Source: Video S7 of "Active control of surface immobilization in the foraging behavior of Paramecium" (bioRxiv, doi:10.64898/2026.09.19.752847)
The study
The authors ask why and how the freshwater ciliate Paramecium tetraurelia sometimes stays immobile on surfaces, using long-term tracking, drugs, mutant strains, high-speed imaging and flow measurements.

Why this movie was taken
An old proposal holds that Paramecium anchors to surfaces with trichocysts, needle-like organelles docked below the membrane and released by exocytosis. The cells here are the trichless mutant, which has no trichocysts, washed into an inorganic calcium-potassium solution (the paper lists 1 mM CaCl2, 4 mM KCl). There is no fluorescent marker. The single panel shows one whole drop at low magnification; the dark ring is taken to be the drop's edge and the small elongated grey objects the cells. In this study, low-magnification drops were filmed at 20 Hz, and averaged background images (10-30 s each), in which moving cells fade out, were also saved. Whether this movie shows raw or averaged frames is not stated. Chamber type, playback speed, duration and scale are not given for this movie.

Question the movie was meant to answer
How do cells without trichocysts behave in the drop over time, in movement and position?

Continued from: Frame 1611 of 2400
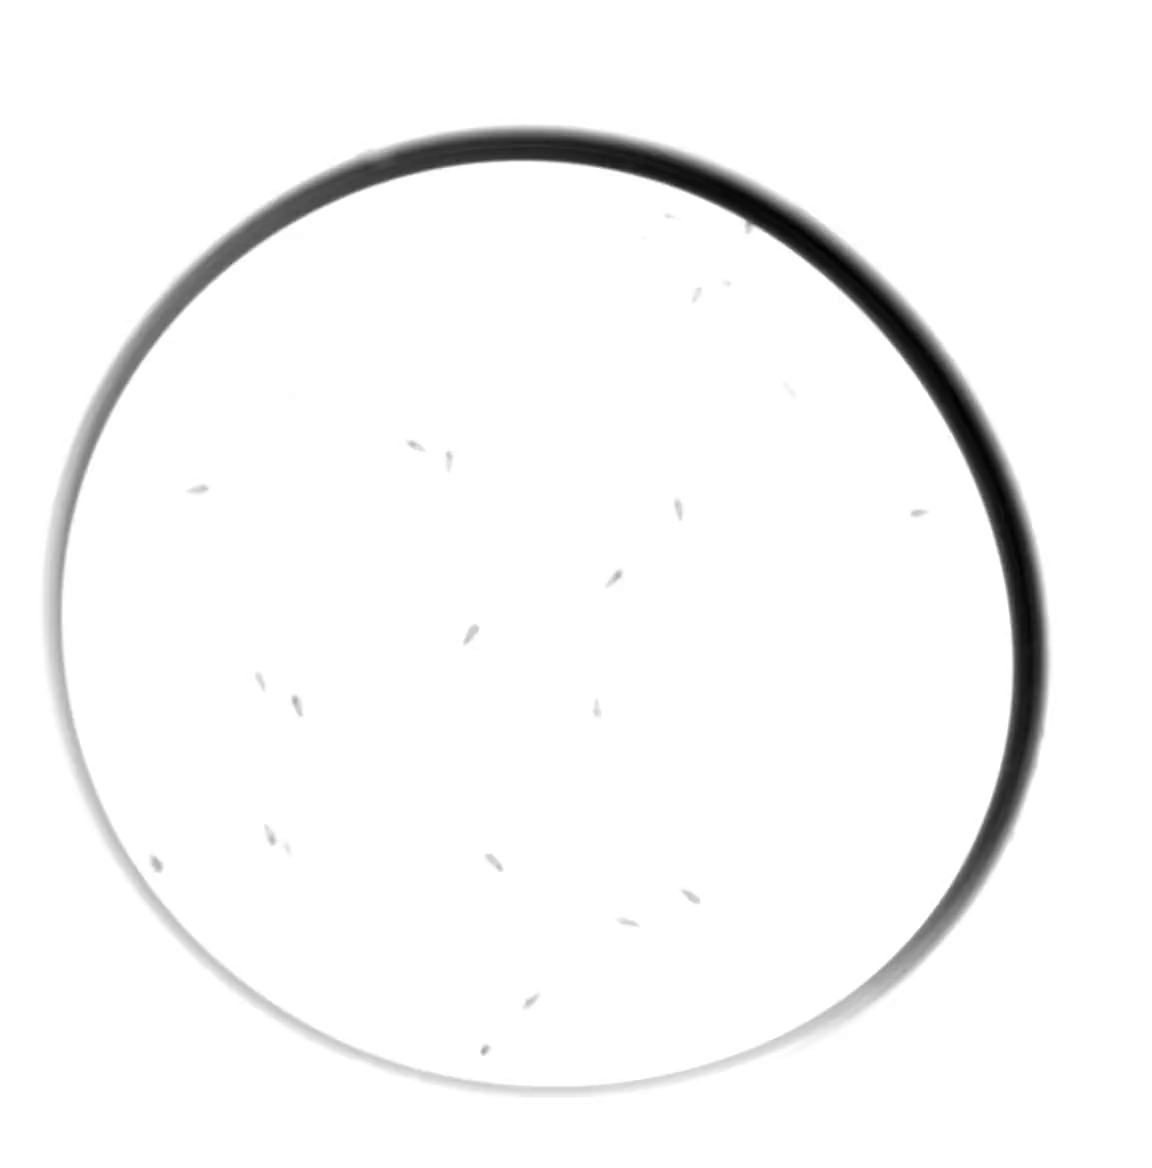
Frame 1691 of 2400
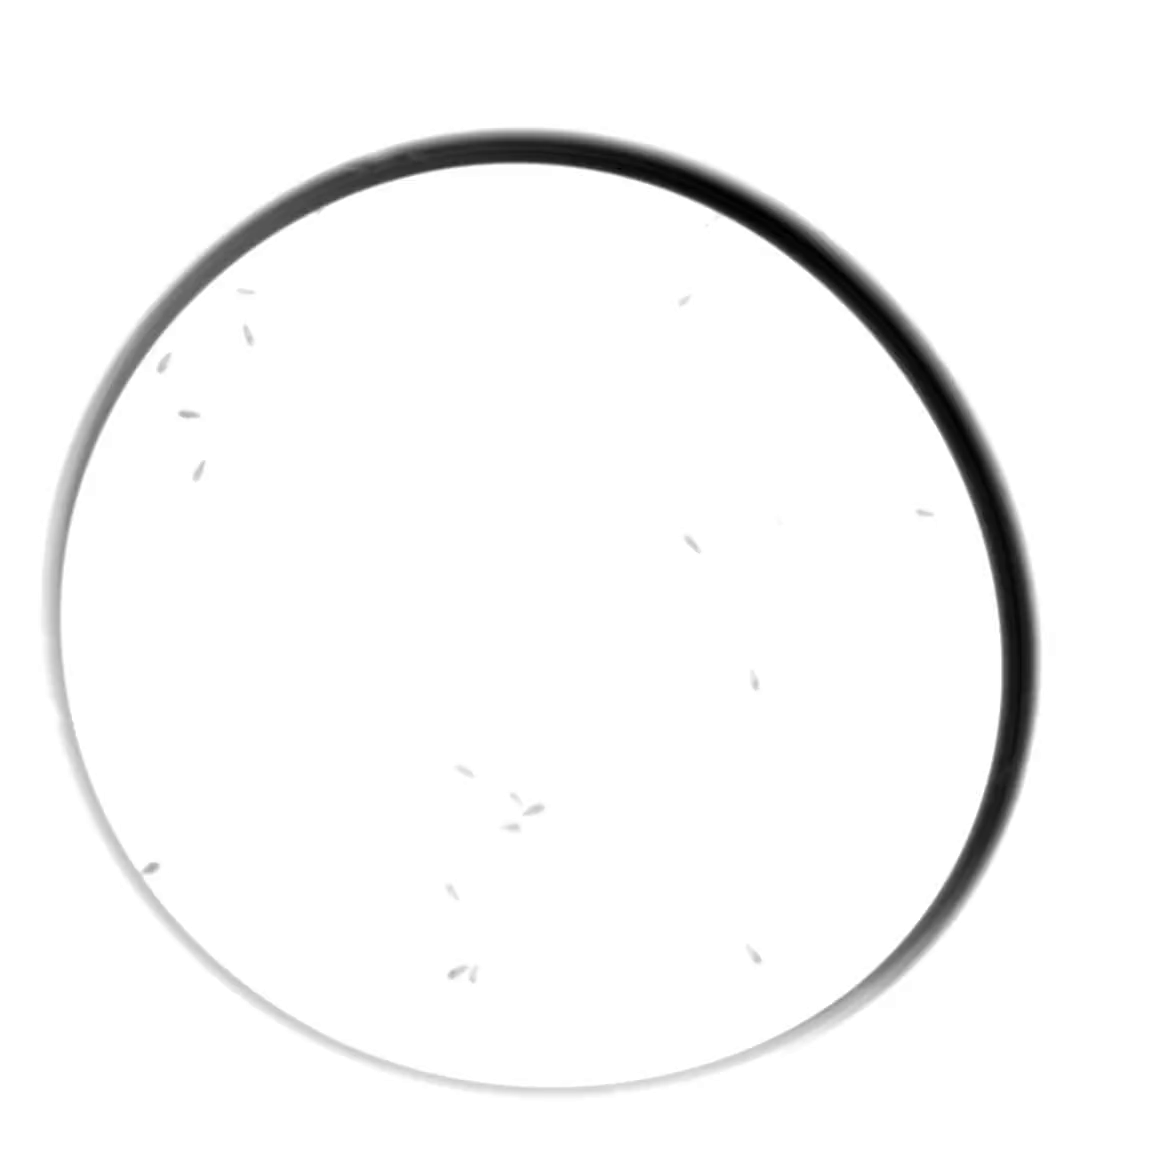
Trichless cells keep releasing and re-forming holds, and for a time departures win: resting cells rise from about twenty to the low twenties, fall to about fourteen, then recover to seventeen or eighteen. The groups turn over too. A knot left of centre forms and disperses, three cells then hold their places near the upper-left meniscus as two more join, and a loose group gathers below the centre. This favours passing encounters or attraction over a permanently sticky site.

A few cells outlast this exchange. One near the right meniscus keeps its place and nearly its angle. The one near the top, right of centre, turns from steep to flat, on through steep again and into a slant, more than half a turn mostly in one sense and within about a body length. That strengthens its reading as one live cell pivoting about a fixed point, probably driven by its own beating cilia.

The body at the lower-left meniscus also turns through about a right angle around one end, so the fixed angle noted earlier did not last; a live, held cell becomes likelier, although meniscus flow could turn a dead one.

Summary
Paramecium swims by ciliary beating controlled by membrane voltage, and it can also stop near surfaces. These frames are probably averages, because no swimmers are seen in the initially blank drop and the drop shrinks by about a fifth by frame 1691; then only cells staying in place register. No trichless cell was resting detectably at frame 1. A brief body appeared before frame 11, and about ten were present by frame 226. Numbers rose to about fourteen, fell to seven or eight, and climbed to near twenty before frame 656. Thereafter they mostly fluctuated between the mid-teens and mid-twenties. New stops roughly matched departures. About half of resting bodies left their place within some twenty frames, yet a few held one for 300 to 400. Cells often pivoted within a body length, then left, as the upper-right V-shaped pair did one after the other before frame 1086. By frame 1691 few cells seen at frame 1481 remained. From about frame 871, cells near the edge were about as common as area predicts or fewer. Immobility is thus reversible and local; its mechanism was not resolved.

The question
Trichless cells are not confined to swimming: they settle across the drop, stay in one place for varying times, often turn there, and leave again. Early emptiness (frame 1) gives way to scattered resting cells (frames 441, 1086, 1481 and 1691) whose positions largely change. Trichocysts are therefore not required for prolonged, reversible immobility. The movie answers the question partly. Settling and turnover are clear if the frames are averages, but swimming paths are invisible, dwell times lack a scale, and identity between views is inferred. Without wild-type cells alongside, it cannot show whether trichocysts normally contribute. It also cannot tell ciliary adhesion from a cell held at the surface by its own beating.

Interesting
1. Held cells pivot. The cell near the top, right of centre, turned through more than a full circle between about frames 1417 and 1691 at nearly one point, and other cells turned in either direction. A shared flow is therefore unlikely; each cell's beating cilia probably turn it. I am fairly sure of the pivoting, less of its cause. High-speed views of cilia, with tracer beads to measure flow, would test whether any cilia grip.

2. Resting begins late, then levels off with large fluctuations. Cells may recover from washing, adapt electrically to the potassium solution, or condition the surface. The rise is clear, its cause uncertain. Varying the rest time after washing, the potassium level and prior surface exposure would separate these, with evaporation prevented.

3. Resting cells form groups that disperse, as below left of centre before frame 1296 and below the centre at frame 1691. Between frames 226 and 871 they lay closer together than random placement predicts and favoured the lower half; later their average spacing was close to random. Respired carbon dioxide, an attractant in other work (PMC9946239), or an early unevenness of the drop might explain the first phase, and chance could suffice for later groups. Confidence is low. Buffering pH or changing cell density would test this.

